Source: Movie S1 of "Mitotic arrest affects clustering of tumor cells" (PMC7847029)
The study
The authors work in vitro with MCF-7 human breast cancer cells that cannot attach to a substrate. They ask whether arrest in mitosis, including by microtubule-targeting drugs, has any effect on how the cells associate with each other.

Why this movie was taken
It introduces a new assay for following cell-cell interaction at the single-cell scale. About 15-20 cells settle in a PDMS micro-well (inner diameter 450 µm) treated with Pluronic to prevent attachment. The caption names no treatment; the text cites the movie for untreated cells. The cells stably express LifeAct-mCherry, a fluorescent actin reporter (red), merged with transmitted light (grey). Single panel, widefield, 10X objective. Images were taken every 10 s for 3 h; the printed clock runs from 00:00 to 179:50, read as min:s. The file may not include every acquired image. Scale bar 50 µm.

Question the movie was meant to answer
When MCF-7 cells cannot attach to the substrate, do they associate with each other over 3 h, and if so how does their arrangement change with time?

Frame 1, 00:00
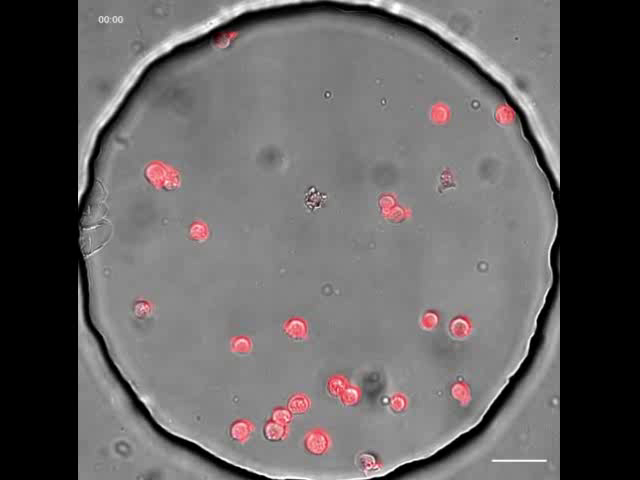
MCF-7 cells are breast epithelial cells that normally adhere both to matrix and to one another, the latter mainly through E-cadherin junctions coupled to cortical actin. Here Pluronic blocks attachment to the well floor, so contact with other cells is the main adhesion left. Without traction, cells must meet by drifting, by cortical activity such as blebbing, or by reaching out with protrusions. Once they touch, cadherin engagement and actomyosin remodelling could hold them together and pull them into a compact group. The experiment asks whether this happens within 3 h.

At the start the population is mostly dispersed. The cells are rounded and unspread, about 15–20 µm across, as expected without a substrate. LifeAct-mCherry reports actin throughout them, often stronger at the rim, where the cortex lies. Several cells carry a lopsided actin-containing bulge, probably a bleb or short protrusion, so their cortex is not uniform. A few cells already touch as pairs, and others form a short chain near the well edge, but they keep separate round outlines, suggesting limited contact; one frame cannot show whether they adhere. Two ragged, granular bodies with little LifeAct signal are probably dying cells or debris, and unlikely to take an active part.

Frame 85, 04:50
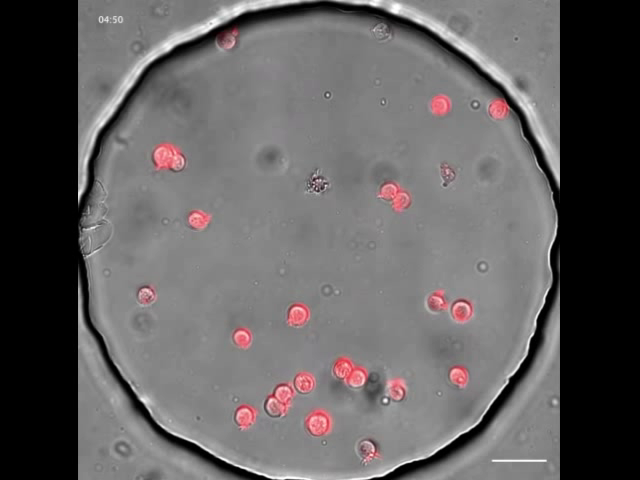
The suspended cells drift together across the well, mostly 10–15 µm in the same direction. The ragged, probably dead body travels with them, so this is probably bulk flow or sliding over the non-adhesive floor, not migration. Cells near both sides also edge inward, which passively helps encounters.

Cells already in pairs stay together as they drift, consistent with early adhesion, though shared flow would also keep neighbours close. In the short chain, by contrast, the third cell now sits slightly apart from the other two, so its initial contact was weak or only apparent.

The cortex is active: LifeAct-containing bulges appear and shift around the rims within minutes, probably blebs or short protrusions. In one close but separate couple, the smaller cell develops such bulges late in the interval as the gap narrows by a few micrometres; whether they help is unclear.

A late arrival settles near the wall with little LifeAct signal, so it may be non-expressing or dying.

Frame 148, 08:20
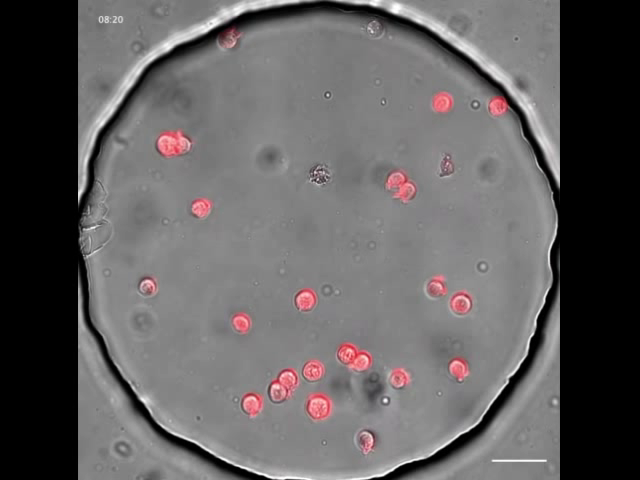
The cells are still mostly being carried rather than actively assembling: no new contacts form. Cells in the more populated half mostly drift about 10–15 µm toward the sparser half, where single cells near the wall move only about 3–4 µm. This difference shortens the distance between the two groups, which passively makes encounters likelier. In the study's companion single-cell movies, one cell treated with CK666 and one with latrunculin A drift at least as fast as an untreated cell, so carriage needs neither Arp2/3 activity nor intact actin.

The existing pairs hold. The pair whose outlines overlap turns by roughly 20° without coming apart, which supports real adhesion more strongly than shared drift did. Early cadherin contacts are a likely basis, but LifeAct cannot show them. Its cells stay distinct, so there is little sign of compaction.

LifeAct-containing bulges keep retracting or moving around the rim, yet none visibly captures a neighbour. Similar projections persist in the companion untreated cell, while the two drug-treated cells stay almost smooth, so many are probably Arp2/3-dependent protrusions rather than simple blebs. The close couple's earlier narrowing has reversed although one of the smaller cell's bulges faces its partner, and the chain's detached third cell moves slightly farther from its former neighbours. Proximity and cortical activity alone are therefore not yet enough for attachment.

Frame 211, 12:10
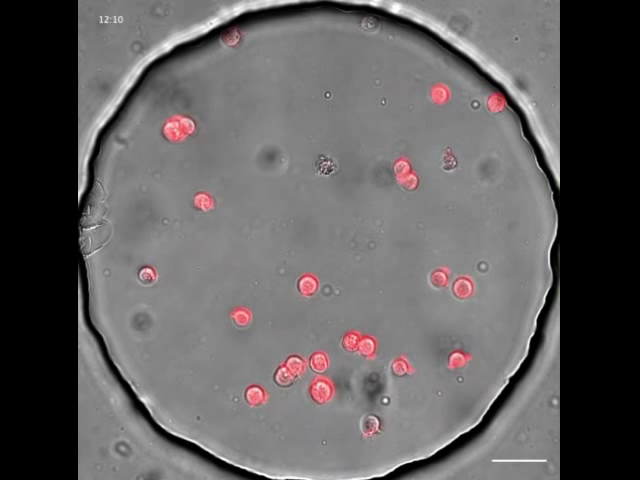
Drift is bringing unattached cells closer, but no new contact forms. Larger cells mostly move farther (about 14–15 µm) than smaller ones (about 6–10 µm), so they gain on neighbours ahead of them. The biggest single cell halves its gap to the chain's former third member, to about 6 µm. The close couple also narrows by about 4 µm, because its larger cell outpaces the smaller. The smaller cell keeps two LifeAct-positive bulges, one of them on the side facing its partner, but neither visibly spans the gap, so protrusive capture has not happened even though the cell is reaching in that direction. The size dependence hints at cells sliding or rolling along the non-adhesive floor, in addition to any bulk flow.

The existing pairs persist, and three turn by roughly 10–20° as units, strengthening the case for real adhesion. Their cells stay distinct and come no closer, so junctions are probably not yet drawing them into compact groups.

The cortex remains dynamic. The pair beside the ragged body loses its bulges and becomes smooth, while an isolated cell near the wall extends thin LifeAct-positive projections, then partly withdraws them without meeting a neighbour.

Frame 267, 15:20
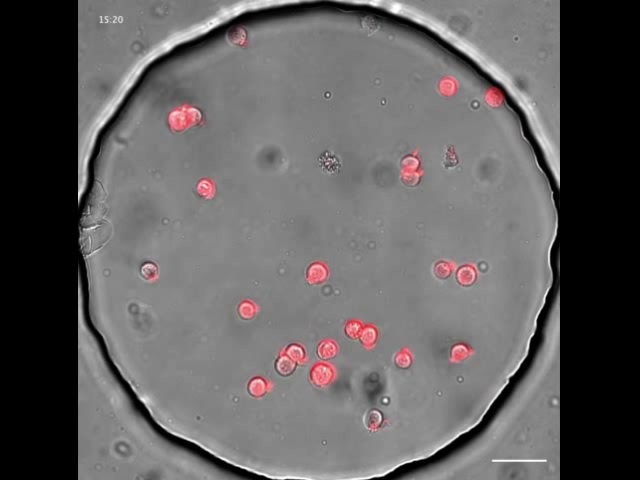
Flow or sliding over the floor is still doing most of the bringing-together, and it also shows how easily near-encounters fail. The chain's former third cell travels about 14 µm while the touching pair it left travels about 11 µm in a different direction, so their gap widens by 7–8 µm. The pair sends LifeAct-positive projections into that gap midway through, then partly withdraws them without capturing the cell. The largest cell closes to about 3 µm from this same neighbour, again without clear contact.

The existing pairs hold. The pair near the ragged body turns by about 30° as a unit, the largest rotation so far, which further supports adhesion. Its smooth phase was temporary: LifeAct-rich bulges return at its outer end and beside the contact, suggesting blebbing or active cortical remodelling there.

In the close couple, the smaller cell's bulge now faces its partner across a narrow gap. Capture is therefore possible, though attachment is not yet evident.

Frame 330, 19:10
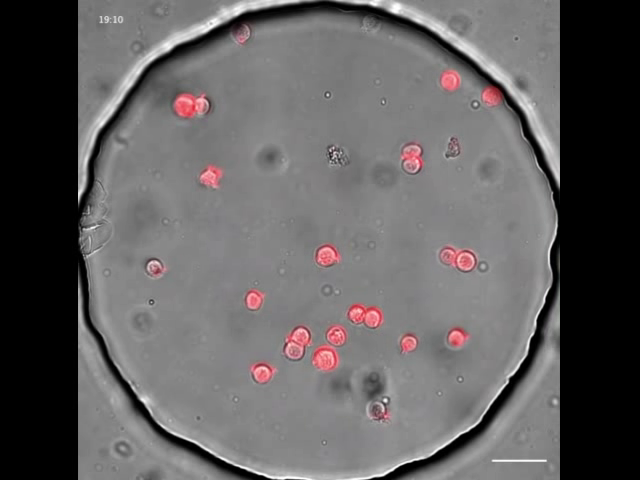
The first new contact of the movie forms, and active capture is a strong candidate. In the close couple, the smaller cell's LifeAct-positive bulge narrows into a neck that reaches its partner by about 16:50–17:10, while the cells are still about 24 µm apart between centres. The cells then close to about 20 µm by 18:10 and 17–18 µm by 19:30, and the neck broadens into a wide LifeAct-positive band where their outlines meet. Meanwhile the smaller cell moves about 4–5 µm sideways to the general drift, toward its partner. A protrusion that adhered and then shortened by actomyosin contraction would explain this. The larger cell's faster drift also closes the gap, so carriage contributes. Whether the contact is adhesive needs it to persist.

Elsewhere carriage continues. The largest cell and its neighbour travel together without joining, and the chain's lost cell falls about 3 µm farther from its former pair. Older pairs hold and some turn by 10–15°, but none compacts; in the pair near the wall the two outlines even overlap less, perhaps through tilting.

Protrusion does not require a neighbour: one isolated cell becomes star-shaped with several LifeAct-rich projections, while the pair beside the ragged body smooths again.

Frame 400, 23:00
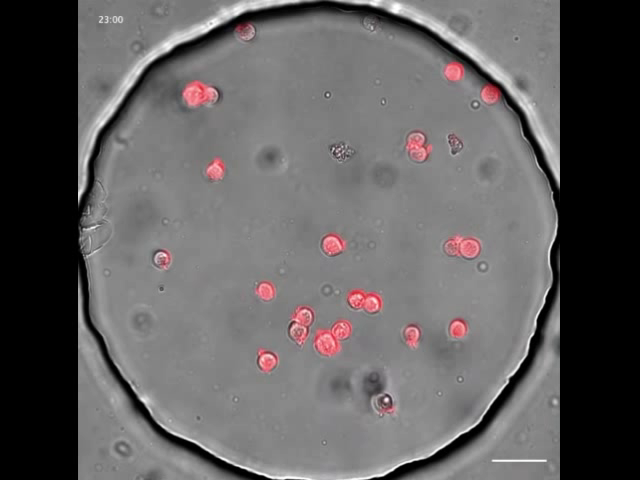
Passive encounter now produces a second new contact. The largest cell reaches the cell lost from the short chain: their gap narrows steadily, and their outlines meet at about 22:00–22:20 (centre spacing about 24 to 18 µm). The larger cell drifts about 15 µm while the smaller moves only about 7 µm, so faster sliding of the big cell explains most of the approach. No clear protrusion bridges the gap beforehand, so active capture is less likely here. Only persistence will show whether they adhere.

The contact formed near 19:00 does persist. The couple moves together and turns by roughly 10°, which supports adhesion, and from about 21:20 LifeAct-rich bulges appear beside the junction. The pair near the ragged body also regains bulges at and around its contact. These could be actin remodelling at young junctions, though blebbing is equally possible.

Elsewhere, the lower cell of another pair grows projections on its free side that capture nothing, while the star-shaped single cell largely rounds up again. No pair visibly compacts.

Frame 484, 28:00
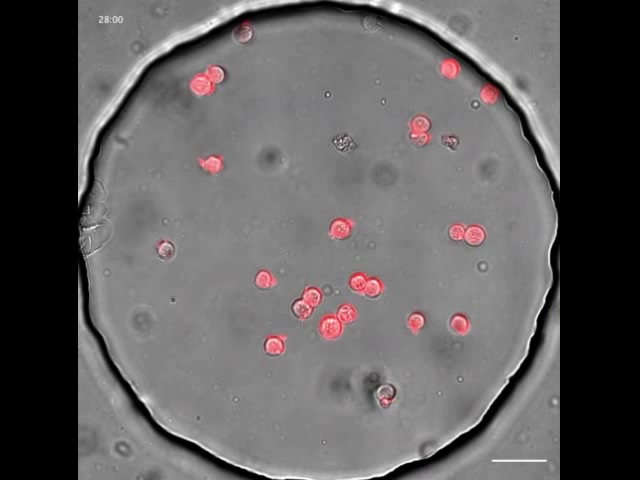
Adhesion now seems to be stabilising the newest contacts, although no further cells join. The largest cell and its neighbour, which had approached at very different speeds, now travel together, about 15 µm each, with their outlines still touching. That change from unequal to matched motion suggests mechanical coupling, although flow may contribute. The contact formed near 19:00 also lasts, and the bulges beside it disappear by the end, so the earlier actin activity there was transient, whether blebbing or junction remodelling.

Older pairs stay joined while turning: one by about 20°, and the pair near the wall by about 35–40°, mostly before 25:00. In that pair the smaller cell emerges almost fully from overlap, supporting tilting rather than separation. Spacing between partners hardly shrinks, so there is still no clear compaction.

Single cells still remodel their cortex. The formerly star-shaped cell regrows projections, and others lose and re-form bulges without capturing anyone. Drift brings two pairs about 6 µm closer, but pairs have not yet merged.

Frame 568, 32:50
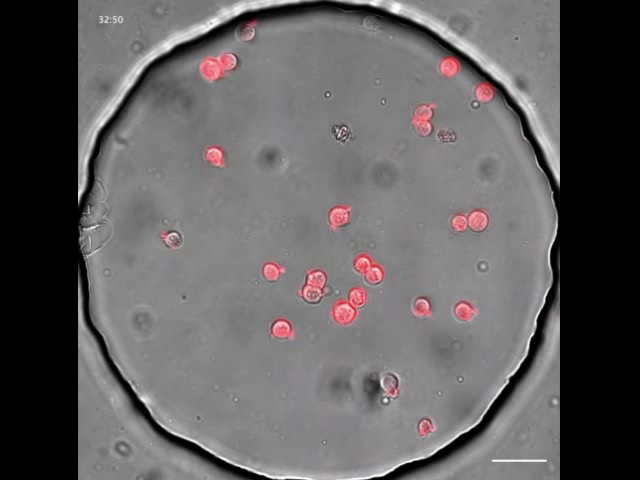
Adhesion is keeping the established pairs together, while uneven carriage begins to bring pairs toward each other. No pairs merge yet. The couple that joined near 19:00 and the pair containing the largest cell both persist, turning by roughly 10–20° with almost unchanged spacing. Two other pairs near the centre of the group turn by about 20°. Turning as units again favours mechanical coupling, but stable spacing argues against compaction so far.

The largest cell's pair moves about 18 µm, against about 15 µm for the pair ahead of it, and their gap shrinks from roughly 13 to 8 µm. No protrusion visibly spans it, so faster sliding or flow is the likelier cause. This pair meanwhile moves slightly away from its other neighbouring pair, so gathering is not uniform.

From about 31:30 that latter pair extends LifeAct-positive projections, some beside its contact, perhaps through blebbing or junctional remodelling. Another LifeAct-positive cell settles near the wall by 29:00, adding a potential partner.

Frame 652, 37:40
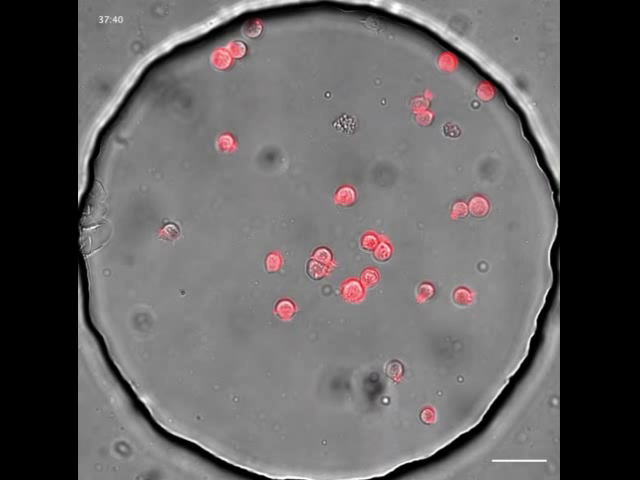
The strongest new sign of remodelling is at an established junction, while aggregation itself pauses: no cells or pairs join. In the central pair farthest from the largest cell, LifeAct-positive projections gather along one flank of the contact from about 35:40. By 37:40 the boundary between the partners looks straighter and the notch opposite the projections shallower, although centre spacing hardly changes. Actomyosin tension and a widening cadherin contact could be starting to flatten the interface, but tilting could look similar.

The three central pairs drift about 21–22 µm at nearly equal speeds, so the gap between the largest cell's pair and the one ahead stays near 8 µm: the earlier approach has stalled. Uneven carriage helps elsewhere, as the pair near the wall moves twice as far as its stationed neighbour, narrowing their gap from roughly 14 to 8 µm.

Protrusion still does not secure partners. One pair's smaller cell grows a bulge on its free side, whereas the central single cell loses most of its projections.

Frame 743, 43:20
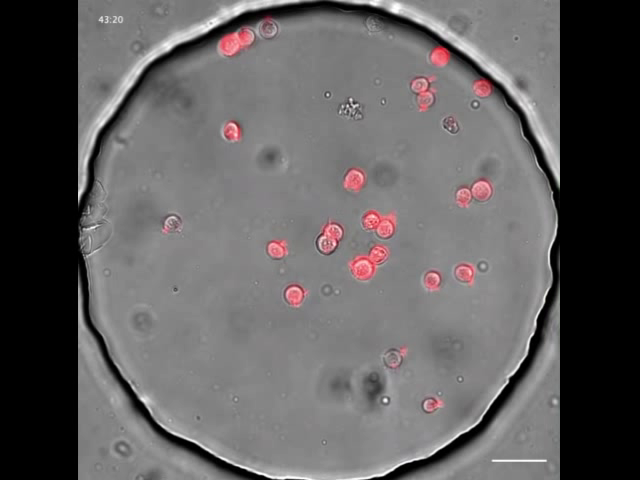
The cells continue to gather in a loose group through uneven carriage, but no new junction forms. The central pair farthest from the largest cell travels about 24 µm, against about 20 µm and partly sideways relative to the pair ahead, so the spacing between their nearest cells falls from roughly 46 to 36 µm. The largest cell's pair also gains about 2–3 µm on that leading pair. No visible protrusion bridges either gap, so flow or sliding remains the likelier cause.

The straight boundary in the first pair did not last. Its flank projections withdraw by about 40:30, and two rounded, overlapping outlines return. This favours tilting or transient cortical remodelling over the lasting junctional flattening suggested earlier. All three central pairs keep nearly constant internal spacing, consistent with adhesion without compaction. In the leading pair, LifeAct-positive projections grow beside the contact late on, again without reaching another cell.

Near the wall, the single neighbour now slides about 14 µm along with the approaching pair, so they barely converge.

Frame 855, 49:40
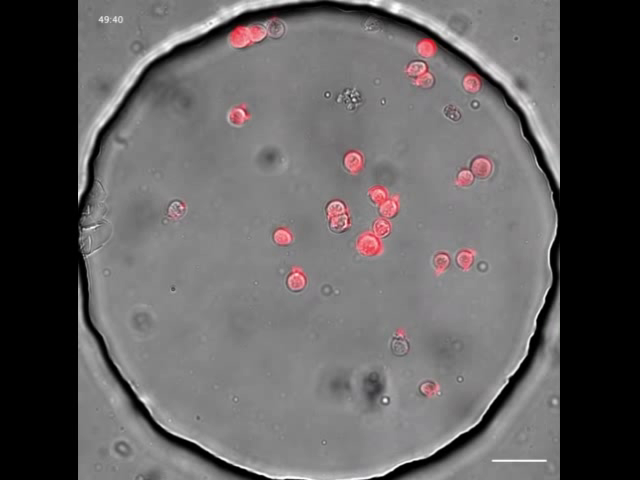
Loose pairs are now being joined into larger groups. The leading central pair turns by roughly 20°, swinging its near cell toward the largest cell's pair, which is drifting faster behind it. The facing cells close from about 25 to 19 µm centre to centre, partly by 45:30 and then in the last minute. They now appear to touch, making a curved four-cell chain. No clear protrusion bridges the gap, so uneven carriage plus rotation is the likelier cause, and adhesion is unproven. Near the wall, another pair slides faster than its single neighbour, and their outlines meet by the end.

The third central pair reorients by about 40°, and its boundary becomes straight again, with LifeAct signal along it and at its ends from about 46:30. This weakens my earlier preference for tilting: cadherin engagement with actomyosin remodelling could be flattening this junction. Centre spacing stays about 12–13 µm, however, so tighter packing is not shown, and the new orientation may simply expose the interface.

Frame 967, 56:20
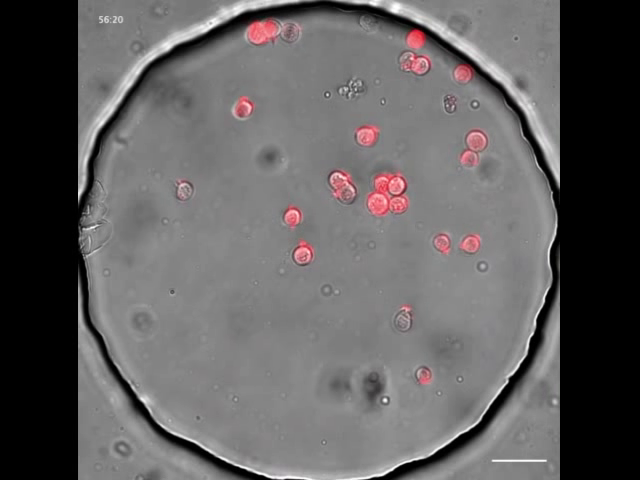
The four-cell chain folds into a compact two-by-two cluster, the first clear change in arrangement beyond simple touching. Its two pairs turn roughly 40–50° in opposite directions, hinging about the contact made near 49:40, while spacing within the pairs changes little. The end cells close from about 46 to 19 µm, mostly by 53:10, and now touch. The hinge held throughout, which supports adhesion there.

The largest cell travels about 38 µm, the opposite end only 11 µm, so faster sliding could swing the chain shut. Growing cadherin contacts and cortical tension would also favour a shape with more cell-cell contact. The outlines stay rounded, so this is rearrangement, with little flattening of the junctions.

In the third central pair, LifeAct-rich projections extend beyond both ends of the straight boundary around 51:00, then withdraw. Its notch returns and spacing rises from about 12 to 15 µm, so lasting flattening again looks unlikely. The wall trio stays together, strengthening the case for adhesion there.

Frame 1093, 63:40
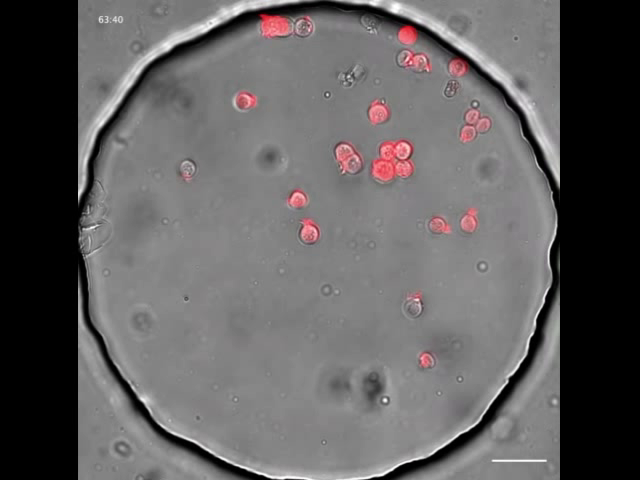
One cell divides without attaching to the substrate, so the group gains a member by birth rather than encounter. The large, smooth round partner in the pair near the side wall elongates slightly around 61:10, and by 62:10 two smaller cells replace it, about 14–15 µm across instead of roughly 20 µm. That speed and the near conservation of volume fit anaphase and cytokinesis; LifeAct does not show the chromosomes. The daughters still touch each other, and the old partner stays in contact, making a three-cell group, so its adhesion probably survived the division.

The two-by-two cluster holds as it drifts about 32 µm, with internal spacing almost unchanged. This supports adhesion, still without tighter packing. Its largest cell extends a LifeAct-positive point toward the neighbouring pair near 61:10, then withdraws it without contact. The cluster does gain about 10 µm on the single cell ahead, probably by faster sliding.

In the wall trio, two strongly labelled cells lose their separate outlines and form one blocky mass, possibly compaction, though overlap is equally likely.

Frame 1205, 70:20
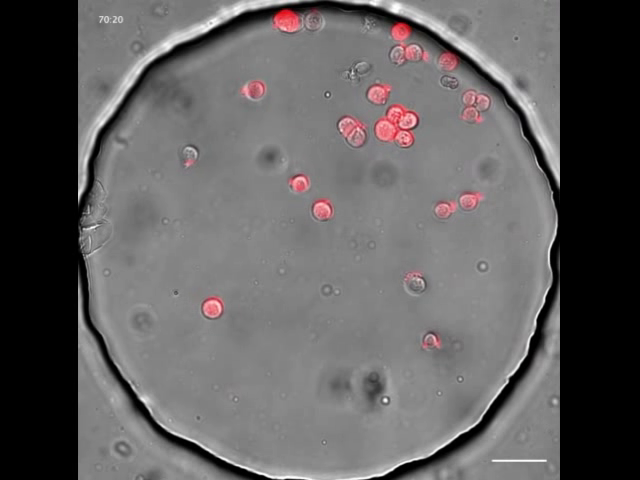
Mechanical coupling now spans the whole two-by-two cluster, which turns by about 25° while drifting some 31 µm, yet its four cells keep their places and nearly their spacing. A loose aggregate would probably shear at such unequal cell sizes, so this supports adhesion, still without clear compaction. The cluster gains another 10 µm or so on the single cell ahead, but only about 2 µm on the neighbouring pair. That pair sends LifeAct-positive projections outward around 66:50–67:50, some toward the cluster, then smooths without contact.

Beneath the wall another pair does reach a neighbour. From about 68:30 a LifeAct-positive projection grows out of its contact into the gap before a strongly LifeAct-positive cell, and by 70:15 it appears to span the gap, although the cell bodies remain apart.

The three-cell group made by division also holds, its daughters turning by roughly 20° together, so division has not visibly loosened it. In the wall trio, the blocky mass rounds up by 66:50. This fits surface tension in a compacting pair, although one cell may simply hide the other.

Two single cells close from about 29 to 24 µm between centres, and one extends a projection toward its neighbour; attachment is not yet evident. A large, smooth LifeAct-positive cell settles by 66:50, adding an isolated potential partner.

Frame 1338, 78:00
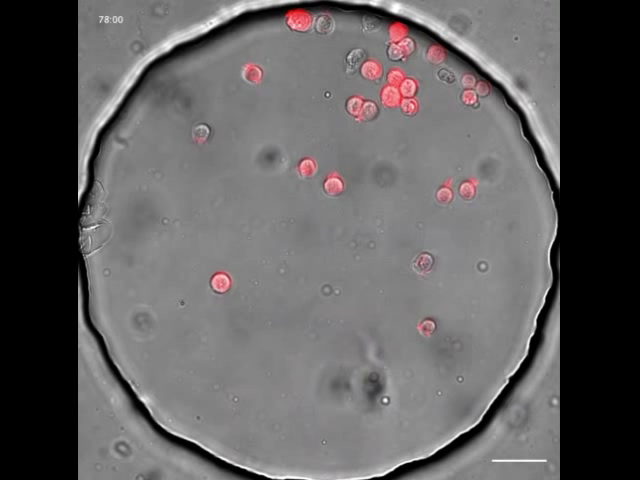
The population gains another multicellular group, and here a protrusion precedes the contact. Beneath the wall, the pair's LifeAct-positive projection lies in the gap to the strongly LifeAct-positive single cell from 70:20 to about 71:00. The pair then swings by roughly 20–25°, and one partner's outline meets that cell by about 72:00–73:00 (centre spacing about 24 to 17–18 µm). The order fits a projection that adheres and pulls the bodies together, although carriage and rotation could also close the gap. The contact lasts to the end of this interval, which supports adhesion.

Proximity again does not guarantee joining. The two-by-two cluster drifts about 31 µm with little change in internal spacing, but the single cell ahead veers aside, keeping a gap of roughly 4–6 µm, and ends beside the ragged, probably dead body. The neighbouring pair turns about 25° as a unit, while LifeAct-positive projections grow beside its contact, on the side away from the cluster.

The two converging single cells now lie about 21 µm apart between centres, with both projections pointing past or away from the gap, so capture is not evident yet. The division-derived group holds.

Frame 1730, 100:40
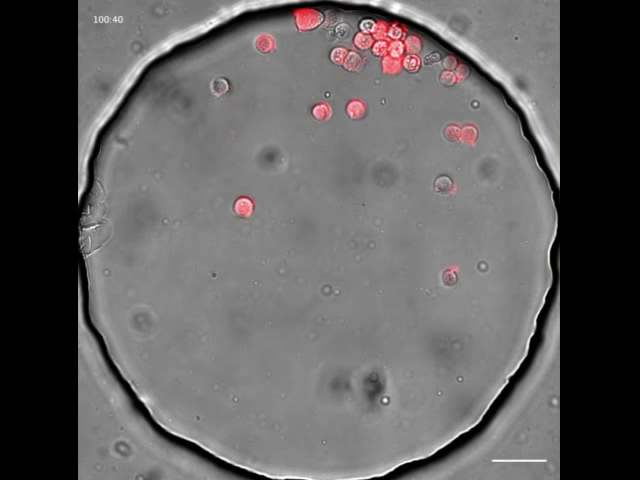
Aggregation accelerates here: separate groups and singles coalesce beneath the wall into one packed island of at least eight LifeAct-positive cells. The two-by-two cluster meets the small wall group by about 85:40, the single cell ahead joins by 89:30, and the wall single by about 96:50, after a thin LifeAct-positive projection appears between it and the island near 95:25. The cluster arrives as a unit, turning 30–40° with its cell order preserved, which further supports cadherin-type adhesion. Carriage probably delivers the cells, and the wall, by stopping them, concentrates encounters. LifeAct looks intense where cells crowd, but overlap there prevents reading this as junctional reinforcement.

The two converging single cells touch between about 85:40 and 87:00 (centre spacing about 21 to 16 µm) and remain joined for over 13 min, consistent with adhesion. From about 80:40 the lagging cell holds a LifeAct-positive projection beside or in the gap, and its base ends up at the new contact, so capture is plausible, although drift could have closed the gap.

Nearness still does not ensure joining. In another loose couple, the larger cell travels about 73 µm against 52 µm and draws level without contact. The neighbouring pair, still extending projections, ends just short of the island.

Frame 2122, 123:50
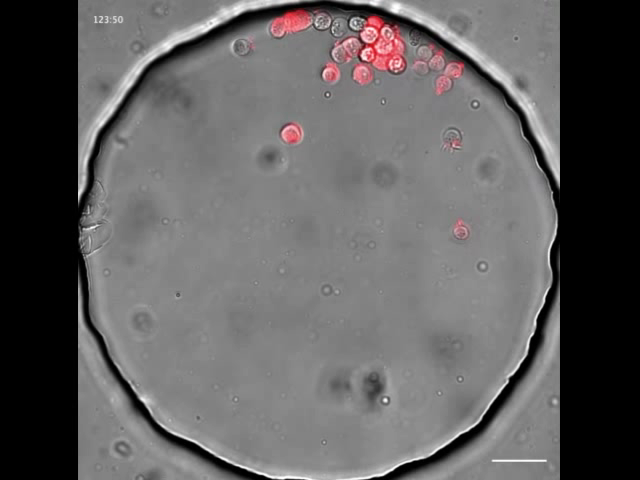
Aggregation shifts from gathering cells to consolidating them beneath the wall. The main island narrows from roughly 60 to 45 µm across, its cells crowding or overlapping more. Cortical tension and spreading cadherin contacts could be compacting it, but stacking against the sloped wall would look similar. The neighbouring pair finally meets it, and weakly LifeAct-positive cells line up as a bridge to the large bright mass farther along the wall, which itself gains a single cell.

The pair that formed near 85:40 travels about 50 µm and turns about 40–50° at nearly constant spacing (15–16 µm), which strongly supports adhesion. It then meets a three-cell wall group, making five. That trio's cells overlapped from about 102:50 to 108 min and later reappeared, suggesting tumbling as a unit.

Carriage still dominates, and near the wall it also runs along it: a ragged, probably dead body slides about 28 µm toward the island. The big isolated cell drifts about 75 µm, smaller ones about 35–45 µm. One small cell's LifeAct-rich projections mostly trail behind it, so they are unlikely to pull it wallward. The loose couple reaches the island's edge still about 29 µm apart.

